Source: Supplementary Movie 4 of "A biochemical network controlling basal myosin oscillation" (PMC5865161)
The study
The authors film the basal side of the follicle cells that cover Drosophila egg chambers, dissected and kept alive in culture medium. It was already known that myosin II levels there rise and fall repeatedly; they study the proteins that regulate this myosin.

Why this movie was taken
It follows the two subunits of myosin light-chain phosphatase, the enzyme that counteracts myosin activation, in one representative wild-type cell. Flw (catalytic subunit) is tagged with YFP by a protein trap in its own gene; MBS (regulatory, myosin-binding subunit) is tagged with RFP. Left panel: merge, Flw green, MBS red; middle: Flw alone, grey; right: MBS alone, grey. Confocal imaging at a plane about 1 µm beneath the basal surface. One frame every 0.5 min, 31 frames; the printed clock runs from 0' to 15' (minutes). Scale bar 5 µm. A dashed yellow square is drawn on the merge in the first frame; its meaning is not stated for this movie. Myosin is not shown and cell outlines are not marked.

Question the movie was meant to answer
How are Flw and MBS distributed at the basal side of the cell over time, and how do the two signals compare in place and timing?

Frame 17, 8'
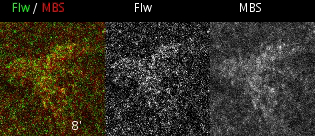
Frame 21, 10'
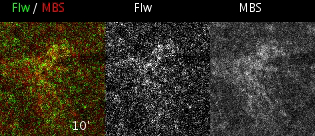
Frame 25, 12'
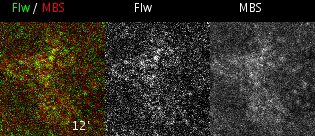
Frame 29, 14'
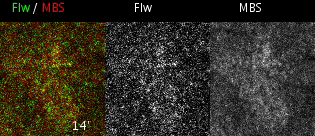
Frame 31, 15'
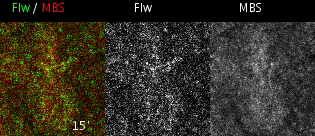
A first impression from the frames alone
MBS returns to the lower arm before a clear return of Flw. Seen: MBS is back in the lower arm as a broad haze by 12'. Flw shows no rise there beyond noise. From 12' to 13.5' the lower arm in the merge is MBS-dominated while Flw is densest around the junction, most clearly at 13.5'. By 14' Flw also occupies the lower arm. Established: MBS is the targeting subunit and Flw the catalytic one, and PP1 catalytic subunits are shared among several regulatory partners. Inference: refilling may be sequential, with MBS docking on cortical actomyosin 1 to 2 minutes before Flw joins. That would briefly leave a targeted but catalytically poor region. My notes treated the subunits as one complex with no delay overall. This refill is the one local episode that could break that rule. Flw noise is a serious rival explanation.

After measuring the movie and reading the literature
Phosphatase halves: no proven order of return
In one fly egg-chamber cell, both halves of the enzyme that switches myosin off are already rising in one part of the cell at about 12 minutes, and the apparent late arrival of one half depends on a single odd frame in a noisy signal.

Myosin phosphatase works as a pair: MBS takes it to actomyosin, Flw does the chemistry. The first reader saw MBS refill the lower arm from about 12' and Flw only at 14', and proposed that MBS docks 1-2 minutes ahead. This is one cell and one refill, with noisy Flw. The needed tests, many cells and swapped tags, cannot be run here.

Seen: MBS returns. In a lower-arm mask drawn from both channels it goes from 16.8±0.7 (8-11') to 23.4±0.9 (11.5-13') and 26.4±1.0 (14-15'). Flw goes from 12.2±0.8 to 17.5±1.0 and 19.6±1.2. So the statement that Flw shows no rise fails up to 13' (z=2.8, or 2.2 if counted from 12'). A mask that follows the domain agrees.

What makes Flw look late is 13.5'. There Flw in the arm drops to 6.8±2.1, then is 20.3 in the next frame, with the junction still bright. This drop is in the lowest 0.2% of box changes.

Everything turns on that frame. Without it, the fitted Flw step is at frame 24, against 25 for MBS, and a lag of 1 minute or more has probability 0.06; with it the order cannot be fixed. In simulations with the observed scatter, the Flw rise over 11.5-13' is reached in 3.2% of runs with a 1 min lag and under 1% with 1.5 min. But over 12-13.5' the small Flw rise suits a 1.5 min lag (56% of runs are as low) and not zero lag (under 1%). I favour an outlier because a plain delay would keep Flw low throughout, MBS also dips in that frame, and the Flw panel mean is its lowest. Against this, the Flw background does not fall there.

Two more points count. Over the whole movie the arm signals correlate best at zero lag, r=0.73. And near the junction MBS recovers while Flw does not, so the channels are not identical everywhere.

No other movie carries both subunits, so repetition is not testable.

The source paper calls Flw and MBS colocalised and synchronised, citing this movie, and plots an offset of about zero, n=21, in Supplementary Fig. 2h,i. Searches found no paper on a live loading order.

Conclusion: the MBS return and the 13.5' snapshot are real in the pixels; sequential loading is not supported, though one refill cannot exclude it. Cause of the dip is untested. The published synchrony remains the better account.

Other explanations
(a) MBS loads 1-2 min before Flw: about 10%. For: frames 25-28 and the step fit with frame 28 kept; the arm next to the junction (below). Against: Flw already up at 11.5-13', and a plain delay predicts low Flw throughout, not up, down for one frame, up. Published synchrony.
(b) Order within half a minute: not resolvable at 30 s sampling; included in the best explanation.
(c) True brief Flw loss at 13.5': about 10%. For: dip over mid arm (2) and tip (6), far outside usual box noise; the Flw background does not fall in frame 28 (43.4 against 41.1 and 42.0), which speaks against simple dimming; same-row flanks barely change. Against: one frame, full recovery in the next, MBS dips too; whole-panel Flw mean is the lowest of the movie and MBS second lowest. Published FRAP half-time of Flw, 38±15 s, allows but strains a full loss and return within a minute.
(d) Pure noise, focus or illumination change in frame 28: within the best explanation; not separately provable.
(e) Misregistration: offset 0.3 px, not the cause.

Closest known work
PMC5865161 (source, opened) is nearest: same two reporters, offset about zero over 21 samples. Same: the joint rise measured here. Different: it averages whole traces and does not examine a single refill or the 13.5' dip. What is left as new: only that one-frame dip, untested. PMC4759631 (opened, passages): Flw-YFP along basal actomyosin at stage 9, both flw and Mbs loss raise phospho-myosin; no paired timing found there. PMC3770619 (opened, passages): zebrafish Mypt1 and PP1beta together alter stress fibres; no loading order in the passages read. PMC6737228 (abstract only, not opened): TIMAP competes with MYPT1 for PP1c-beta; a possible reason for unequal pairing.

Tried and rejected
Arm mask, box, sub-regions, two backgrounds and a leave-one-out moving mask: Flw is up in frames 24-27 in the distal arm in all. Against my reading: the part nearest the junction (rows 60-74) shows no Flw return, 23 in 8-11', 18.5 in 11.5-13', 17.9 in 14-15', while MBS goes 27.8, 24.8, 30.3; a persistent difference there, not a delay that closes. My first injection test used less scatter than observed and one favourable window; a check replaces it and weakens it. Earlier claim that both frame-28 means are the lowest was wrong: Flw is, MBS is second lowest. Saturation (at most 0.25% of pixels), registration and repeated frames checked.

